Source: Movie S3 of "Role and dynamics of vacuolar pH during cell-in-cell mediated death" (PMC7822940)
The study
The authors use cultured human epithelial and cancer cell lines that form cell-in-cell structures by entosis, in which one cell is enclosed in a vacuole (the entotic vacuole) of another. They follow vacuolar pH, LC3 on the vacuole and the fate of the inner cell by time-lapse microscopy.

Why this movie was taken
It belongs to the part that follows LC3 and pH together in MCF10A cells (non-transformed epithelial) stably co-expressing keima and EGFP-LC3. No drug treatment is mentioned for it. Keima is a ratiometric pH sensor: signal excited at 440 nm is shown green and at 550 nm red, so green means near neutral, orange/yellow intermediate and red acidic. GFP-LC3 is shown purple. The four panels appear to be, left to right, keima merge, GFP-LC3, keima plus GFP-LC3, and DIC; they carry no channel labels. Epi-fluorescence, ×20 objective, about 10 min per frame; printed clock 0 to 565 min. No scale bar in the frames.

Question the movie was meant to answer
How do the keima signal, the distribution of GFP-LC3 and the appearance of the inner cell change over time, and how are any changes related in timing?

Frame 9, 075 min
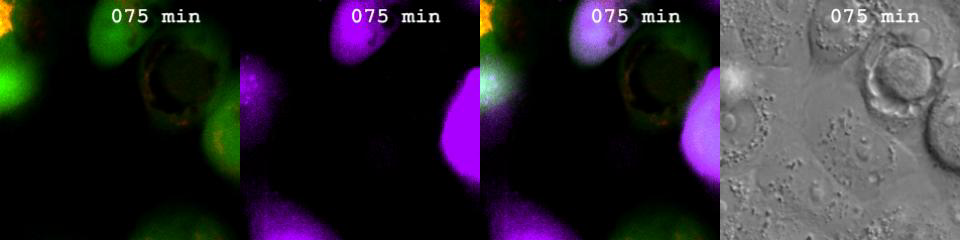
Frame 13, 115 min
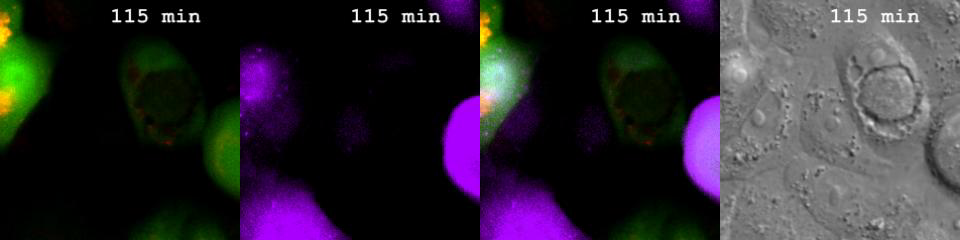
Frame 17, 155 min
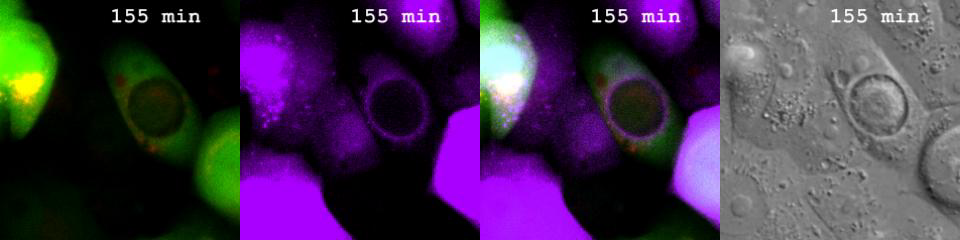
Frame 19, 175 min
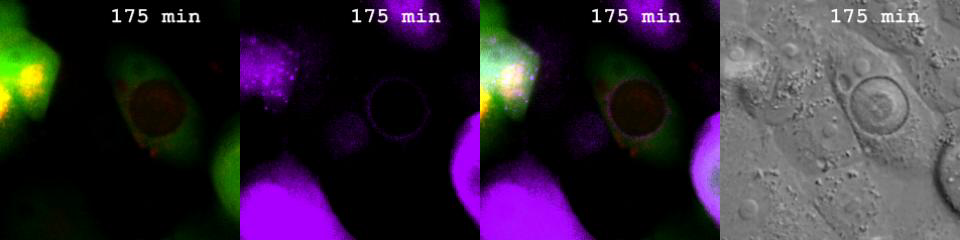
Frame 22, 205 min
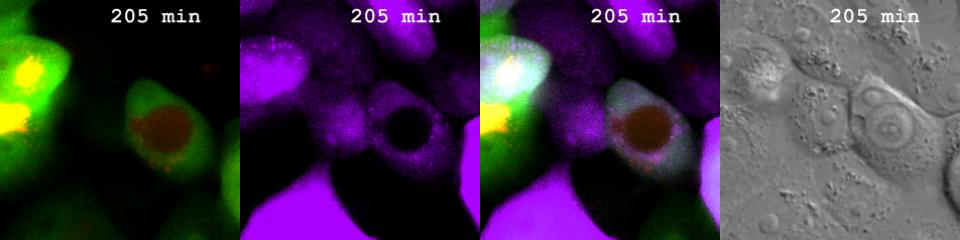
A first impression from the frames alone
The vacuole lumen closes, reopens, then closes tightly as the LC3 ring appears. Frames: the keima-dark space narrows by 105-115 min and reopens by 135 min as a wide crescent toward the host nucleus. It is gone by 155 min, the first frame with a GFP-LC3 ring. Inference: the host may export, regain and again export vacuolar fluid. The last closure could act as an osmotic or ionic trigger for LC3 lipidation, or could follow from V-ATPase-driven ion flux. The inner cell widening to fill the lumen would look similar. Established: disturbed ion balance can trigger LC3 lipidation on other single-membrane compartments. The notes do not explain a reversible volume cycle just before the ring.

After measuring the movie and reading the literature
Fluid around engulfed cell vanishes as LC3 appears
In one cell-in-cell pair, the clear fluid around the swallowed cell shrinks and breaks up, comes back, and then vanishes within about 20 minutes, in the same interval in which the host's LC3 ring first shows; why it vanishes, and whether it matters for LC3, was not tested.

What could not be tested comes first: lumen volume in 3D, the order of events within 10 minutes, and any perturbation of ions, osmolarity or V-ATPase. The claim is therefore about timing in one pair, with no cause shown.

A cell swallowed by its neighbour sits in a vacuole with fluid around it. In this pair the fluid space narrows, widens and vanishes. The keima-dark area falls from about 1300 px at 85 min to 474 at 115, returns to 1461 at 145, then drops to 275 at 155 and 15 at 165. DIC, with steady brightness, shows the same.

The two closures differ. The first is partial: the wall becomes scalloped, with small dark pockets beside it. By 145 min one smooth ring of fluid is back. I infer break-up and rejoining for at least part of this. The second is abrupt. The vacuole outline shrinks from about 67 to 61 px, and by hand fits the inner cell widens from about 47 to 54-58. The automatic inner radius at gap directions did not rise (23.5 to 21.5 px), so the widening is provisional. The inner nucleus becomes visible and keima turns red by 175-185.

The LC3 ring is not visible at 145 and is present at 155. Gain jumps at that frame. The ring is still there at 175, with brightness back down, so it is real; its onset frame is uncertain.

Other movies limit the claim. Closure with LC3 onset is seen in 1 of 6 movies. S1 shows a similar final closure with acidification, at 60-min frames and without LC3. S6 shows lumen opening, scalloping, reopening and closing around a live cell, and LC3 earlier with no open lumen in sampled frames. S5 shows an LC3 ring on an already tight vacuole. So lumen collapse is neither specific to death nor needed for LC3 in these movies.

The paper pictures the states in Figs 3A and 4A; the passages read do not describe lumen size, and its panel times do not fit the movie clock. Fig S4 was not opened. Only the source paper was opened; related work on macropinosome shrinkage and LC3 control is known here from abstracts.

My best reading is a change of the inner cell and vacuole at the start of entotic death, by swelling or flattening plus vacuole shrinkage (0.45). Flattening or focus alone remains open (0.25). Fluid export as the LC3 trigger is possible but weak (0.08).

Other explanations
1. Host exports, regains and exports fluid, and the last export triggers LC3. For: vacuole outline falls at LC3 onset in 1 pair. Against: S5 and S6 show LC3 without a preceding closure in sampled frames, the partial closure at 115 brings no ring, and order within 10 min is unreadable. Export and regain of fluid as such 0.2; as a trigger 0.08.
2. Flattening of the pair or focus change at constant lumen volume. For: DIC contrast falls steadily after 155. Against: vacuole outline gets smaller, not larger. One focal plane cannot exclude it. Probability 0.25.
3. Display artefact. Gain jumps at 155, but DIC brightness is stable and shows the same closure. Below 0.05 for lumen; moderate for the LC3 onset frame.

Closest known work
Nearest paper opened: the source, PMC7822940 (in part); same pair and LC3 timing, states pictured, lumen change not described in the passages read. No other paper was opened. Abstract openings only: PMC9203271 (ion-driven macropinosome shrinkage), PMC9630563 (macropinosomes fragment as they mature), PMC9082624 (V-ATPase and LC3 on single membranes), PMC12128658 (LC3 and osmotic imbalance on lysosomes), PMC5813257 (ATG16L1 WD40 domain). Florey and colleagues on osmotic imbalance and LC3 is from memory, a lead only. What is left as new is a description in 1 pair; novelty is limited by four searches.

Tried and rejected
Flood-fill and half-drop segmentation leaked and is not used. Display gain as the cause of the lumen change: rejected, DIC is stable. Gain as sole cause of the ring: rejected, ring persists at 175. Closure as a general requirement for LC3: not supported by S5 or S6. Swelling against flattening: not separable, as display scaling and pH both change keima signal. S2, S4, S5 and S6 were looked at by eye in sampled frames, not measured.

